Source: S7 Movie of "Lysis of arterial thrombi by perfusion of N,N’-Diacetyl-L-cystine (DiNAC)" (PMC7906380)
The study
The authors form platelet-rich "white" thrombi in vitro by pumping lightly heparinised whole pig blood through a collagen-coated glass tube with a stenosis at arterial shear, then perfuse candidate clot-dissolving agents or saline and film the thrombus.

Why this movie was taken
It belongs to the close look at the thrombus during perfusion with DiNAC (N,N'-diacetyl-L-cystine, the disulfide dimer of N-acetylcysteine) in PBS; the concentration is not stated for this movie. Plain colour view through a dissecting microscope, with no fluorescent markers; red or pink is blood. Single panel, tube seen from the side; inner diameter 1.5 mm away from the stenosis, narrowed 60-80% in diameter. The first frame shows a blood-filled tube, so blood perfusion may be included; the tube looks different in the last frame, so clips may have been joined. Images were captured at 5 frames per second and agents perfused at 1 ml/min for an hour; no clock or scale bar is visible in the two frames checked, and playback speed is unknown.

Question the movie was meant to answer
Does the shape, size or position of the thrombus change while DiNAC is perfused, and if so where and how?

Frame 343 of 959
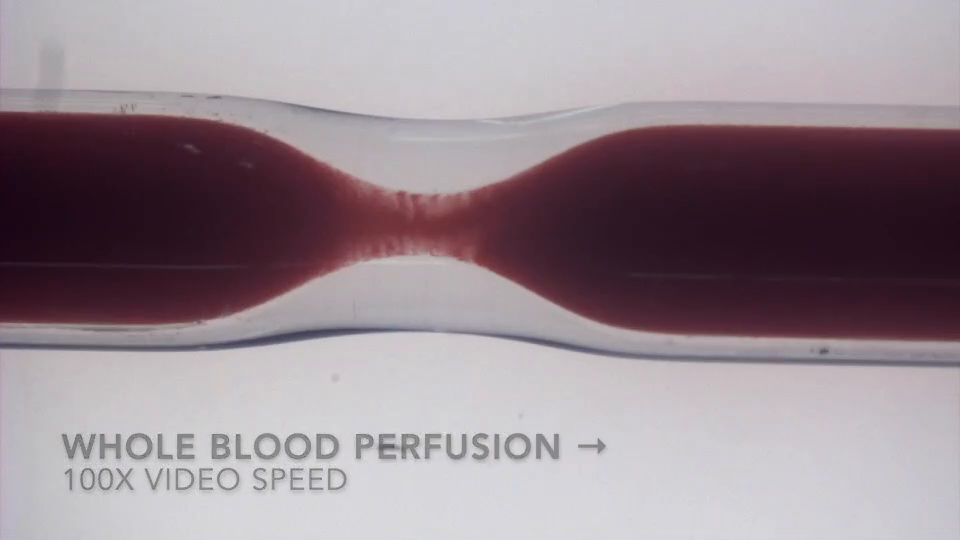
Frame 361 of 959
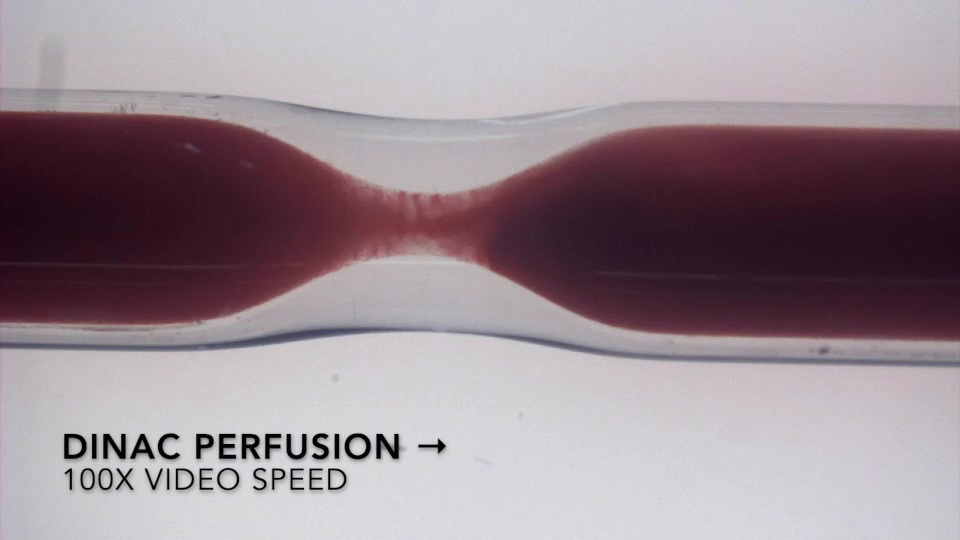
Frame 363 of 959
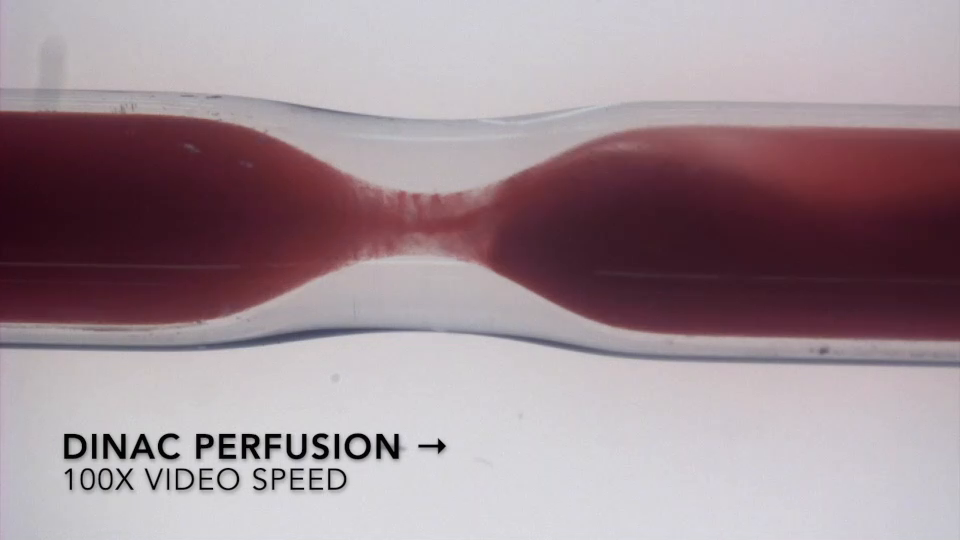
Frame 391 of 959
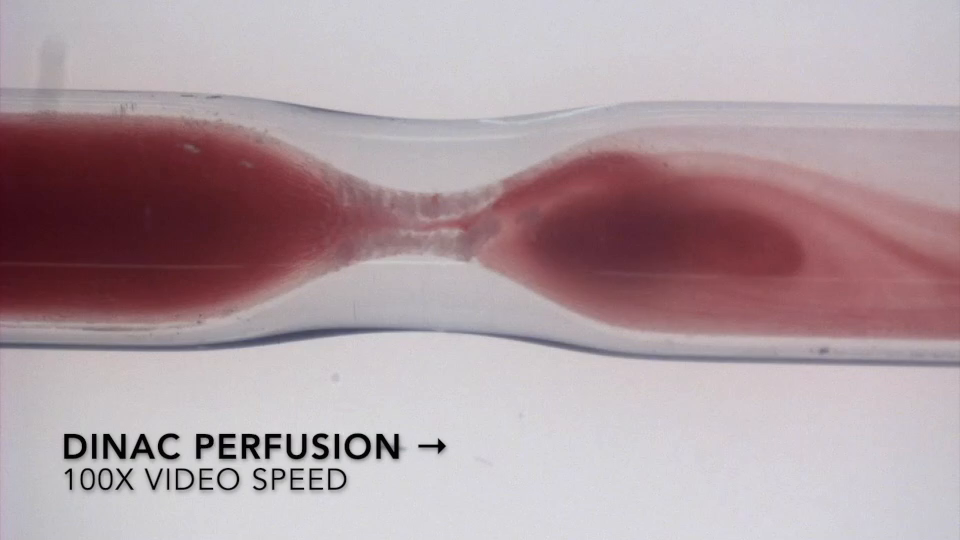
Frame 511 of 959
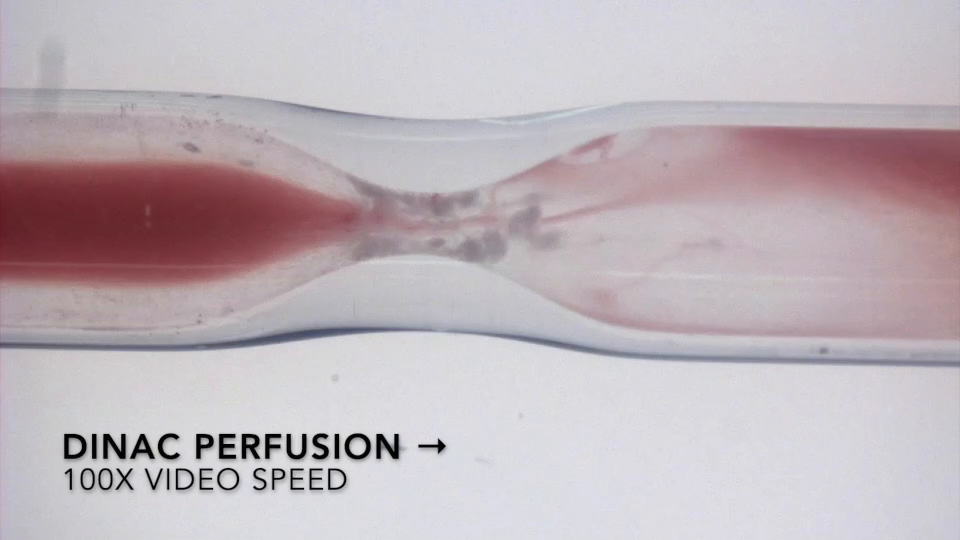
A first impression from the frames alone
Breakup comes as one early burst and not as steady dissolution. Seen: the ribbed, nearly continuous lining at 411-438 becomes separate grey clumps by 466, with a clump out in the expansion. By 493 that clump is gone and dark clumps cap the exit. Most reshaping falls roughly 5-9 minutes after the DiNAC label, if playback is 30 frames per second at 100x. From about 657 to 904 the wall deposits barely change, although exposure is much longer. Inference: a fragile subset of links may fail quickly (loosely packed downstream platelets or accessible VWF), leaving a resistant core. Alternatively, the restart of flow may remove whatever is weakly held. At 466 dense blood still fills most of the upstream view, so breakup precedes full washout. A slow chemical dissolution would be expected to continue with exposure.

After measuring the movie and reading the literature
Clot breaks early, then barely changes, then snaps
In one tube perfused with DiNAC, the platelet clot broke into clumps mostly between about 4 and 8 minutes, then hardly changed for about 15 minutes until its dangling pieces left within seconds during an apparent disturbance; the paper's average curves already show early loss followed by flattening.

A white thrombus lines the throat of this tube when blood is replaced by DiNAC. No saline lead-in, pressure trace or matched per-tube area curve exists here, so the cause of what follows is untested in this tube.

What is seen: with dilute blood separated from grey platelet signal by colour, throat coverage peaks near frame 445 at 0.61, falls to 0.32 by 509 and ends near 0.24. Turnover of structure peaks at about 440-450; the deposits are almost still from about 650 to 915. At the labelled 100x, and with Fig 6A's 15 and 30 min images matching the expected frames, this places the burst about 4-8 minutes after clear fluid arrives. The first reader's central impression holds for this movie.

Against it: coverage rebounds to 0.46 at 541, so some of the fall was reversible (movement, masking), and loss then continues to about 685. Blood masks the lining before 440. One clump is already downstream by 377-389. A flow break at 535-539 briefly abolishes the upstream core. The quiet stage still has stretching tethers. Finally, between 929 and 931, tethers, fragment and bubbles disappear together while the red stream bends and the view shifts; a mechanical cause is likely but the order cannot be resolved.

Does it repeat? The other DiNAC movie breaks after a similar 4-6 minutes, but goes on to near-complete loss, so the burst-plus-plateau pattern is 1 of 2. The single PBS movie passes through the same fluid change with its throat mass intact, as do the single tPA and abciximab movies. The NAC movie shows pieces downstream at changeover, which favours some restart stripping. The upstream stream narrows smoothly through 413-479, so no surge is visible at onset. Flow restart alone is therefore unlikely but not excluded. Dense upstream blood does not mean an unexposed thrombus: clear fluid lines the wall by about 401. A resistant core is not established, and S2 argues against it as a general feature.

The source paper holds the finding in substance: fissures, tethered fragments and eventual breakage in the text, and mean area curves with most DiNAC loss within 5-15 minutes against flat PBS. What remains is event timing within one tube, and a caution that the tether breaks arrowed in Fig 6A coincide with a disturbance. Overall: a real early burst in one tube, probably DiNAC-dependent, ordinary in light of the paper's own data.

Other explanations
1. Flow restart strips weak material, no chemistry: about 15% as main cause. For: a clump is out by 377-389; S1 NAC shows pieces downstream soon after changeover. Against: the main burst lags fluid arrival by about 4 min; S3 PBS shows none. Not excluded in this tube without a saline lead-in.
2. Masking by blood and contrast change: about 10% as main cause, but contributes to size. For: red covers the throat before 440; the 541 rebound. Against: clumps visibly move, separate and leave.
3. Contraction of the lining into denser clumps rather than loss: about 10% as main cause, 40% as a contributor. For: throat grey standard deviation rises 0.06 to 0.09-0.10; the authors mention contraction in controls. Against as sole cause: clumps depart.
4. Flow disturbance drives the late losses: about 70% for 929-931, possible for 535-541. For: at 931 the red stream is bent, bubbles are gone and the view has shifted. Against: the tether break could have come first and changed the stream; sampling cannot order them. Not evident for the 438-465 onset.
5. Plateau because force fell in the widened channel, not because the remaining core is chemically resistant: plausible, untestable without pressure.

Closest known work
PMC7906380 (source, opened): same fragmentation and same early-loss-then-flattening mean curve with PBS control; what is left as new is only the within-tube event timing and the coincidence of the final break with a disturbance. PMC9785393 (opened, selected passages): VWF aptamer BB-031 in a microfluidic arterial thrombus, patency within the first minute of reperfusion and area reduction, vehicle stable; different agent, no fragmentation kinetics in the passages read. PMC10784280 (title and abstract opening only): NAC with rtPA in stroke patients.

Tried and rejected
Exit-region area as a loss measure: rejected, blood eddies and growing bubbles contaminate it. Component counts: noisy (1-9 before 500) and later inflated by bubbles, not used. Throat values after 931: unreliable because the stage moved. Frames 777 and 903 are dark but the scene is continuous either side, so they do not explain the plateau. Area curves for other movies were not made; comparisons are visual plus published means. Five literature searches returned no other study of DiNAC breakup kinetics.

